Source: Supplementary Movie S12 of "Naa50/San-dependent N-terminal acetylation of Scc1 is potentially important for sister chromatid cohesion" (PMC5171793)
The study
The authors use fly genetics, biochemistry and live imaging of Drosophila S2 cells to ask what Naa50/San does in mitosis, and whether its role involves Scc1, a subunit of the cohesin complex that holds sister chromatids together.

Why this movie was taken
It belongs to a set in which control or San-depleted cells carry an empty plasmid or a plasmid expressing a form of Scc1. This cell was transfected with the empty plasmid (pHW) and treated with san RNAi for 96 h. Left panel: α-tubulin-mCherry alone (microtubules), grey. Middle: GFP-histone H2B alone (chromosomes), grey, with an arrowhead added by the authors to mark one H2B-labelled body they follow. Right: merge, tubulin red, H2B green. Maximum projections of 5 planes 0.8 µm apart, one every 30 s; the printed clock (h:min:s) runs from 00:00:00 to 00:47:30. No scale bar is visible in the frames supplied.

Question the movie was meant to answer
How do the chromosomes and the spindle behave over time in a mitotic cell depleted of San, without added Scc1?

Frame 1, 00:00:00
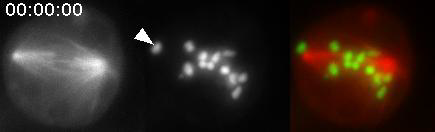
This is a Drosophila S2 cell in mitosis, where a spindle of microtubules (α-tubulin-mCherry) has to capture and sort the chromosomes (GFP-H2B). Normally the cohesin ring, closed by Scc1, holds sister chromatids together. Their kinetochores can then attach to opposite poles and pull against each other, and this tension stabilises attachments and brings chromosomes to the equator. The spindle checkpoint delays anaphase until they are attached, after which separase cuts Scc1. San is an N-terminal acetyltransferase, and the experiment asks whether its loss disturbs this system, with the empty plasmid giving the baseline without added Scc1.

The cell has already built a bipolar spindle, with microtubules converging on two well-separated poles, so gross spindle assembly has not failed. Its chromosomes, however, form no metaphase plate. About a dozen compact H2B bodies are strewn along the spindle axis, several clustered around the broader, brighter pole, while the marked body lies beside the opposite, sharply focused pole, well away from the rest. This could be ordinary prometaphase before congression, or scattering after sisters lost cohesion too early. The small, separate bodies would suit single chromatids, but this resolution cannot distinguish them from paired sisters; their later movements should help.

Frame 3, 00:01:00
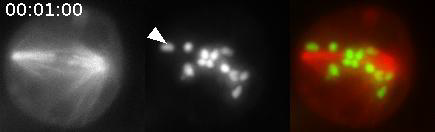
The marked chromosome leaves its pole and starts travelling toward the spindle middle, so it can engage microtubules and move on them. It advances slowly in the first 30 seconds and farther in the next, while the pole stays put. It also swings from a tilted position until its long axis lies along the neighbouring microtubule bundle, as if drawn along that track.

A plus-end-directed kinesin at its kinetochore (CENP-meta, the fly CENP-E) could be carrying it; chromokinesins pushing on its arms, or microtubules from the far pole pulling its kinetochore, are alternatives. None of these is labelled. Normal late congression of paired sisters would look like this, but a single chromatid whose kinetochore is captured from the far pole could make the same trip, so the ambiguity remains.

The other chromosomes barely shift and stay scattered, with no plate forming and no coordinated anaphase separation.

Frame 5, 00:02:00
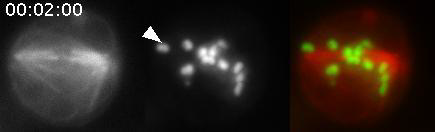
The marked chromosome stops its advance and slips back toward its pole, a little in the first 30 seconds and farther in the next, so its gap to the neighbouring body widens. The earlier move toward the spindle middle was therefore a brief excursion, with no sustained congression so far. A reversal like this suggests that poleward pull, perhaps from dynein or shortening kinetochore microtubules, now outweighs the forces driving it inward. A chromatid without a sister pulling from the far pole would behave this way, but so would a paired chromosome attached to one pole only.

Others pivot more than they travel: a body between the marked pole and the central cluster swings its long axis round, and three near the broader pole line up in a row. Microtubules are evidently still remodelling, as that pole's fan draws closer to the spindle axis. The marked pole looks less focused, though it may have drifted out of the imaged planes. There is still no plate.

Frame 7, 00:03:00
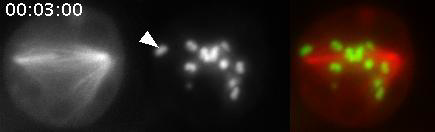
The marked chromosome still cannot hold a place toward the spindle middle. It stays put for about 30 seconds, then slips slightly poleward while its long axis tilts off the microtubule bundle. Meanwhile its two nearest neighbours edge inward, so the gap between them grows. This extends the earlier retreat and fits a kinetochore pulled mainly from one pole, whether of a lone chromatid or a pair with unbalanced attachments.

At the opposite pole, the row of three breaks up, mostly in the first 30 seconds: the outer two shift together away from the pole while the innermost stays. The pair lies along that pole's oblique microtubule fan, so chromokinesin pushing or growing microtubules may be driving it outward. Its joint movement could reflect a link or simply shared microtubules.

Both poles now look sharply focused, so the marked pole's earlier blurring was probably focal drift. The spindle stays bipolar without a plate or coordinated anaphase: chromosomes move locally, but are not being aligned.

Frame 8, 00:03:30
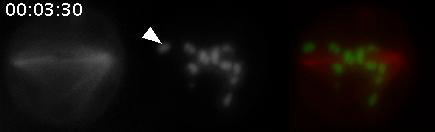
The two chromosomes that had moved outward together along the broad pole's oblique microtubules now part. The inner one moves back poleward to rejoin its neighbour, while the outer one travels farther from the pole, roughly doubling the gap. Nothing therefore holds them firmly together, which favours shared microtubules over a lasting link as the reason for their earlier joint movement. Poleward kinetochore pulling on one and chromokinesin pushing on the other could explain the split. Sisters that had lost cohesion could also part like this, but so could two unrelated chromosomes, and the frames do not show which they are.

The marked chromosome reverses again, moving inward and slightly off the spindle axis and narrowing the gap to its neighbours. Its kinetochore attachment is probably changing rather than locked to the pole, although one step does not make congression.

Both poles remain in place, and there is still no plate. Both labels dim together, which suggests an imaging change rather than microtubule loss.

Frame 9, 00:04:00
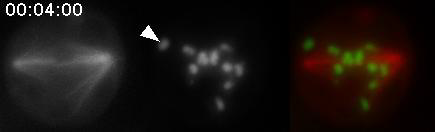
The broad pole's oblique microtubules carry both chromosomes outward again. The inner one, which had just returned poleward, reverses and leaves its neighbour, while the outermost travels about as far and swings its long axis across the bundle. A body that alternates direction within 30 seconds is unlikely to be held by steady tension from both poles. Arm-pushing chromokinesins and growing microtubules, countered by intermittent poleward pull at the kinetochore, would explain it, though neither force is visible here.

The marked chromosome does not build on its inward step: it turns and drifts slightly farther from the spindle axis, so that step led to no lasting attachment toward the equator. The two brightest bodies, by contrast, keep their places side by side near mid-spindle. They could be balanced there, but whether they are sisters is unresolved.

Tubulin and H2B both brighten again, confirming that the earlier dimming was an imaging change. The bipolar spindle persists, with no plate or anaphase.

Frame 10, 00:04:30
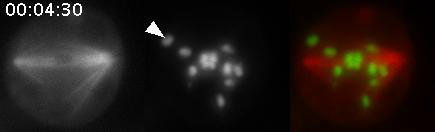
The two brightest bodies near mid-spindle draw together until the gap between them almost closes, forming a compact four-lobed cluster. If they are sisters still joined by cohesin, this could be a relaxation after being stretched between poles, with the lobes as the two arms of each chromatid. But two neighbouring chromosomes, each showing paired sisters, would give the same four lobes, and rotation within the projection could contribute. They at least hold their mid-spindle position, unlike the scattered bodies.

The marked chromosome steps inward but also farther off the spindle axis, while its nearest neighbour slips poleward, so the gap between them narrows from both sides. Sideways drift suggests weak or changing attachment rather than congression along the main bundle. Near the broad pole, both bodies that had been carried outward move slightly back, again showing no steady position.

Microtubules in that pole's oblique fan now resolve into separate bundles, and a faint oblique bundle is clearer at the marked pole, so the spindle is still remodelling without a plate or anaphase.

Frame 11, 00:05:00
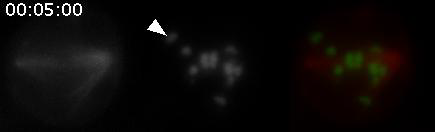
The chromosomes near the broad pole are being drawn back toward it. The inner of the two that had been carried outward returns to its neighbours, and a body on the other side of the spindle axis also shifts poleward, so three of them now almost touch. Kinetochore pulling seems to outweigh outward pushing here for the moment. The outermost body stays put but swings its long axis across the oblique bundle, so it probably still lacks a stable attachment.

At mid-spindle, the four-lobed cluster now reads as two parallel bars side by side along the spindle axis, each lying across it. Bioriented sisters still held together would lie like this, each facing a pole, but two adjacent chromosomes remain possible.

The marked chromosome takes a second inward step while moving still farther off the axis, so it is not congressing along the main bundle. Both labels dim together again, an imaging change rather than microtubule loss; there is still no plate or anaphase.

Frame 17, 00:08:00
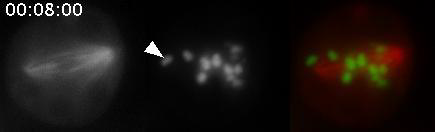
The broad pole recaptures its outermost chromosome. The chromosome first jumps farther out in 30 seconds, by about a fifth of the spindle length, and lingers for about a minute. It then starts back slowly, roughly doubles its pace, and joins the cluster near that pole by 08:00, while the oblique bundle fades. Poleward kinetochore pull, by dynein or shortening microtubules, has probably overcome outward pushing. That it can be reeled in suggests a working attachment to this pole, but not to both.

The marked chromosome also ends its sideways drift, returning toward the axis until it sits close beside its own pole. That pole moves inward and then partly back as the spindle tilts, so some of the approach is the pole's own movement. Eight minutes in, the chromosome has made no lasting progress toward the equator.

The mid-spindle bars lose their parallel alignment and become two offset ovals without heading for opposite poles, so they could still be sisters or just neighbours. The spindle stays bipolar, with chromosomes scattered and no anaphase.

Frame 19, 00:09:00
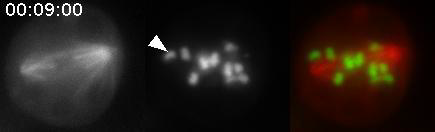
The spindle keeps exchanging chromosomes between its pulls without settling them at an equator. The body just off the central cluster slides toward the marked pole, most of it in the first 30 seconds, as the marked chromosome's neighbour creeps the same way. Near the broad pole, one chromosome instead edges toward mid-spindle. Such independent, opposite moves suggest that each kinetochore follows its own changing attachments; lone chromatids or badly attached pairs could both do this.

The marked chromosome drifts a little inward and off the axis, and its pole shifts back outward, so it now lies beside the pole rather than beyond it. That pole briefly shows two separate bundle ends, then looks focused again; passing splay or tilt could explain this.

An oblique bundle reappears at the broad pole, so its earlier fading was not permanent, and the nearby outermost chromosome again slips outward. The two mid-spindle bodies draw together again in the second 30 seconds, still unresolved as sisters or neighbours, with no plate or anaphase.

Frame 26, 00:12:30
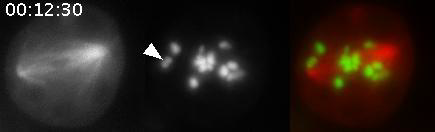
The marked pole is gaining chromosomes instead of releasing them to an equator. The marked chromosome's neighbour slides poleward and off the spindle axis, mostly in the first minute, leaving a wide gap to the central cluster. The marked chromosome also moves poleward at first, then stays beside the pole while its long axis turns. By 11:30 the two almost touch, but they part slightly afterwards, so this looks more like capture by the same pole than a firm link. Poleward kinetochore pull without a matching opposite pull would explain it, in lone chromatids or in pairs attached to one pole.

The broad pole's outermost chromosome is drawn back into its cluster by 11:00, so its latest outward slip was again temporary. A small, faint body stands out beside another broad-pole chromosome at 09:30 and drifts inward over the next minute until it is lost near the central cluster, so a tiny chromosome or chromatid is also unattached to any fixed place. The mid-spindle bodies form a V, then a more compact, many-lobed cluster. This could be several chromosomes gathering or rotating, which makes calling the whole group one sister pair less safe. The lower body stays apart from it.

Both poles persist though their bundles splay and shift; 12.5 minutes in, there is no plate or anaphase.

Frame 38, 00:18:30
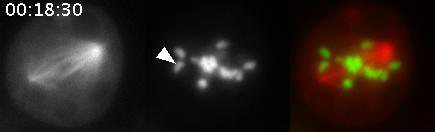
The spindle keeps pulling chromosomes out and back without bringing them to an equator. The marked chromosome and its neighbour make an inward excursion together by 14:30, nearly touching, then both return poleward by 16:30. Their shared motion fits attachment to the same pole's microtubules, though a link between them cannot be excluded. The later inward shift of the marked chromosome largely follows its pole, as the spindle rotates and shortens in projection after 16:30; tilt could explain some of that shortening.

Near the broad pole, one chromosome travels outward along the oblique bundle until 15:30, then is drawn back in the next minute, while another ends up isolated beyond the cluster.

The central group opens into several bars at 15:30 and a V at 16:30 before compacting again, strengthening the case for several chromosomes rather than one sister pair. A small, faint body repeatedly separates from it and comes back, possibly the tiny fourth chromosome or one of its chromatids. At 18.5 minutes there is still no plate or anaphase, so mitosis remains delayed.

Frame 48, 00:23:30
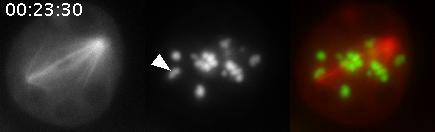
The spindle still holds most chromosomes in unequal, shifting attachments rather than aligning them. The marked chromosome stays beside its pole and follows it outward as the spindle lengthens again in projection, so the pole's earlier inward shift was reversible. Its neighbour nearly touches it at 20:00, then moves away, arguing against a firm link and favouring capture by the same pole. The isolated lower body drifts farther from the spindle, probably because it lacks balanced attachment.

The small, faint body leaves the central cluster toward the marked pole by 20:00, then returns gradually by 23:30. Other tiny bodies become distinct on the broad-pole side, which would fit several copies of the small fourth chromosome, or its separated chromatids, though focus may have revealed them.

Near the broad pole, the chromosome row bends and swings across the axis as oblique bundles spread, while the central cluster loosens without splitting poleward. At 23.5 minutes there is still no plate or anaphase, consistent with an unsatisfied spindle checkpoint.

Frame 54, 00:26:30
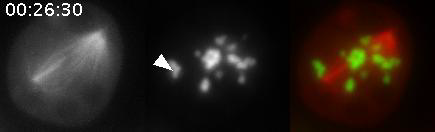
The marked pole pulls its two chromosomes together again. Between 24:00 and 24:30 the neighbour closes the gap to the marked chromosome, and they then stay in contact for about two minutes as they tilt together. They have met and parted before, so kinetochores drawn to the same pole remain the simplest explanation, although tangled arms or residual cohesion cannot be excluded. When the pole moves inward around 25:30 the pair shifts part of the way with it, as chromosomes attached to that pole would.

The small, faint body again leaves the central cluster toward this pole, is farthest out around 25:00, and returns by 26:30. Such repeated trips suggest alternating captures without balanced tension. The lower body pivots and edges back toward the spindle.

Near the broad pole, the row swings round within 30 seconds and the outlying chromosome rejoins it by 25:30. One body hangs off the row at 24:00, rejoins it, and has separated again by 26:30, so its hold there is loose. Faint bodies appearing elsewhere may simply have come into focus. There is still no plate or anaphase.

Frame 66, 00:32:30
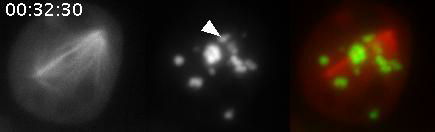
The marked chromosome breaks away from its neighbour and switches poles. H2B cannot tell the two apart while they touch, so its identity from here rests on the authors' arrowhead. By 27:00 it has moved inward, at 27:30 it cannot be separated from the central cluster, and by 28:00 it lies beyond the spindle middle on the broad-pole side. H2B signal there doubles by 28:30 and two bodies are distinct at 29:00, so a chromosome has joined the fainter one already present. The crossing covers about half the spindle length in a minute and is not reversed. A bioriented pair should be halted near the equator by its sister's opposing pull, so this favours a lone chromatid released by one pole and captured by the other; a pair attached wholly to one pole could also switch.

The broad pole meanwhile loses a chromosome. The body hanging off its row runs outward between 26:30 and 27:30, about a fifth of the spindle length every 30 seconds, then stays stranded far from the spindle. Chromokinesin pushing along that pole's steep oblique microtubules, after the kinetochore let go, would explain it.

The neighbour left behind stays near the original pole, creeping inward, and the lower body turns and drifts toward that pole. There is still no plate or anaphase.

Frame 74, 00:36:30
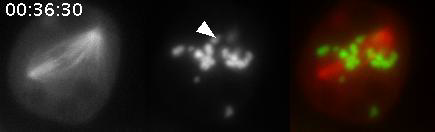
A second chromosome now crosses the spindle from one pole's influence to the other's. The lower body, which had drifted toward the marked chromosome's original pole, barely moves until 33:00. By 34:00 it lies beneath the central cluster, and by 34:30 it has reached the broad-pole row, merging with it by 35:00. Such a fast run without a stop at the equator suggests capture and poleward transport by the broad pole, perhaps by dynein, with little opposing pull. The short oblique bundle from the first pole is still visible at 34:30, after the body has gone, and fades only later. The body therefore probably let go of these microtubules, rather than losing them to disassembly.

The body leaves a small, faint one behind, which it had met at 33:30. A second small body sits on the other side of the central cluster at the same time, so at least two tiny chromosomes or chromatids are wandering here.

The marked chromosome stays on the broad-pole side, edging only slightly back by 36:30, so its own switch has lasted. The body beside it drifts toward the broad pole and blurs, probably leaving the imaged planes. The central cluster loosens into several bodies as the main bundles spread apart. A gap now separates it from the enlarged broad-pole group, but this is not anaphase: the central bodies do not move poleward together, and stragglers remain.

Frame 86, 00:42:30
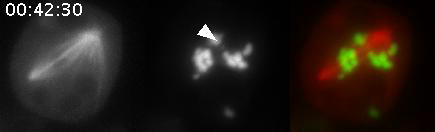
The last large chromosome in view near the marked chromosome's original pole now leaves it. This old neighbour had only crept inward, but it reaches the edge of the central cluster by 37:30, passes around its outer side, and lies beside the marked chromosome by 38:30. By 39:00 two bodies stand end to end in a column reaching from the cluster toward the broad pole, with the arrowhead on the trailing one. They could have changed order within that 30 seconds, so I cannot tell which chromosome leads. The column stays in contact with the cluster until about 41:30 and is free of it by 42:00. A second chromosome following the same path suggests that the first pole's attachments are not lasting, and that little opposing pull stops such chromosomes at the equator. Lone chromatids fit this well, though pairs attached to one pole are not excluded.

The central cluster rounds up near mid-spindle. The small body beneath it touches it by 39:00, ventures out toward the first pole from 40:30, and is back against it by 42:30; the other small body, on the far side of the cluster, is no longer separable once the old neighbour passes over it. In the broad-pole group, one body swings out toward its pole. The compact central mass resembles partial gathering, but there is still no complete plate, and no poleward movement of two chromosome sets that would signal anaphase. The distant body remains stranded.

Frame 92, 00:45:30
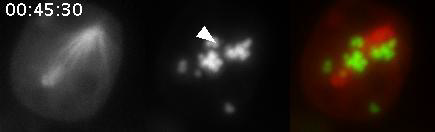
The spindle is probably tilting or shifting in depth rather than starting anaphase. From about 44:00 the first pole dims and moves inward, shortening the spindle by roughly a tenth in projection, while the broad pole stays almost still. A chromosome appears beside the first pole, as a faint haze from 44:00 and distinctly by 45:00. No comparable body leaves the central cluster, so it most likely entered the imaged planes from above or below. A chromosome may therefore have stayed near this pole out of view while the visible ones left.

The small, faint body beneath the central cluster separates from it, and then the pole comes to the body, so this is not simply poleward travel. The central cluster opens from a rounded mass into a lobed star, which argues against a maturing plate. The gap between it and the broad-pole group narrows, the opposite of anaphase separation. The chromosome at the arrowhead stays on the broad-pole side of mid-spindle, its switch of poles still not reversed, and the stranded body stays isolated. After 45 minutes, the mitotic delay continues.

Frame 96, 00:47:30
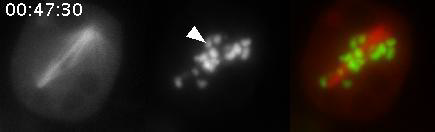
The first pole draws in the stranded chromosome. After being isolated for about 18 minutes, it speeds up toward the spindle from 46:00, covering roughly a sixth of the spindle length in each of the next two 30-second steps, then curves toward that pole and slows. It is still moving at 47:30, about a quarter of the spindle length short of the pole. A run this fast suggests that its kinetochore still works and has caught a microtubule, with dynein a likely motor, so its isolation reflected lost attachment rather than permanent expulsion. The broad pole's oblique bundle fades meanwhile, leaving a narrower spindle.

The first pole sharpens and moves back outward, as expected if its dimming was a tilt or shift in depth. Its accompanying chromosome follows, while the small, faint body stays behind.

At the arrowhead, two bodies lie apart by 47:30. They could be separating sisters, but are more simply the two chromosomes that formed the column there earlier.

The movie ends without a stable plate or anaphase. Repeated release, recapture and pole switching fit premature cohesion loss and an active checkpoint, though neither cohesin nor kinetochores were labelled, and one cell cannot prove it.

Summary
A bipolar spindle normally aligns chromosomes because cohesin holds sisters together while their kinetochores are pulled towards opposite poles. The resulting tension stabilises attachments, and the checkpoint delays anaphase until attachment is complete. In this San-depleted cell the spindle stays bipolar for 47.5 minutes, rotating and remodelling its oblique bundles, but most chromosomes never settle. At 00:00 the H2B bodies are already scattered along it. The marked chromosome makes short inward and sideways moves but no lasting progress until about 26:30, then appears to cross to the broad-pole side by 28:00, about half the spindle length in a minute. Meanwhile, between 26:30 and 27:30, the broad-pole group ejects another body, which stays stranded until the first pole begins to draw it in at 46:00. A second chromosome crosses between 33:00 and 35:00, and another probably follows between 36:30 and 38:30. A central cluster gathers and loosens without becoming a full plate. Movement is therefore active, probably driven by kinetochore motors and microtubule dynamics, but lacks lasting opposing pulls.

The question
The movie clearly answers how this cell behaves: its chromosomes stay scattered, reverse and change poles on a persistent bipolar spindle, with no complete plate or anaphase. Scattering is plain at 00:00, 04:00 and 09:00; 32:30 shows the marked chromosome on the broad-pole side, although its identity through contact with its neighbour and its passage by the cluster relies on the arrowhead; 47:30 shows continued misalignment. The contrast with the companion movies is strong: the control cell with empty plasmid (S11) starts with a plate and is in anaphase by 03:30, and a San-depleted cell given wild-type Scc1 (S14) forms a plate and is in anaphase by 36:30. Each is one cell.

The cause is answered only partly. The authors' legend calls the marked body a single chromatid, and pole switching fits sisters that separated too early and an active checkpoint, but H2B alone does not show this. In another San-depleted cell (S6) centromere spots lie scattered, whereas a control (S5) lines them up in a tight plate. Pairs attached to one pole remain possible here, as does weakened rather than lost cohesion: in fly embryos, removing most cohesin leaves sisters joined yet misaligned, with attachments repeatedly made and released (PMC6168270). The start of mitosis and any loss of cohesion were not seen.

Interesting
First, the poles are unequal: the broad pole has more oblique bundles and, for most of the movie, more chromosomes. It may nucleate or hold more microtubules, perhaps through extra centrosomes. The asymmetry is fairly clear, its cause speculative; centriole and γ-tubulin markers in many San-depleted and control cells would test it.

Second, the stranded chromosome leaves the broad pole in under a minute and is drawn back toward the first pole after roughly 18 minutes, so release and capture probably both remain possible late in a long mitotic delay. I am fairly sure of both journeys, less sure that chromokinesins and dynein drive them or that the body was unattached between them. Kinetochore and Mad2 markers, full-depth imaging and motor inhibition could test this.

Third, at least two small, faint bodies leave and rejoin the central cluster; both are visible at once from 34:30 to 36:30, on opposite sides of it. They may be fourth chromosomes or their chromatids, whose small arms would offer little surface for chromokinesin pushing. Their identity is uncertain, and focus may mislead; fourth-chromosome FISH, with a centromere marker and chromokinesin depletion, would help.

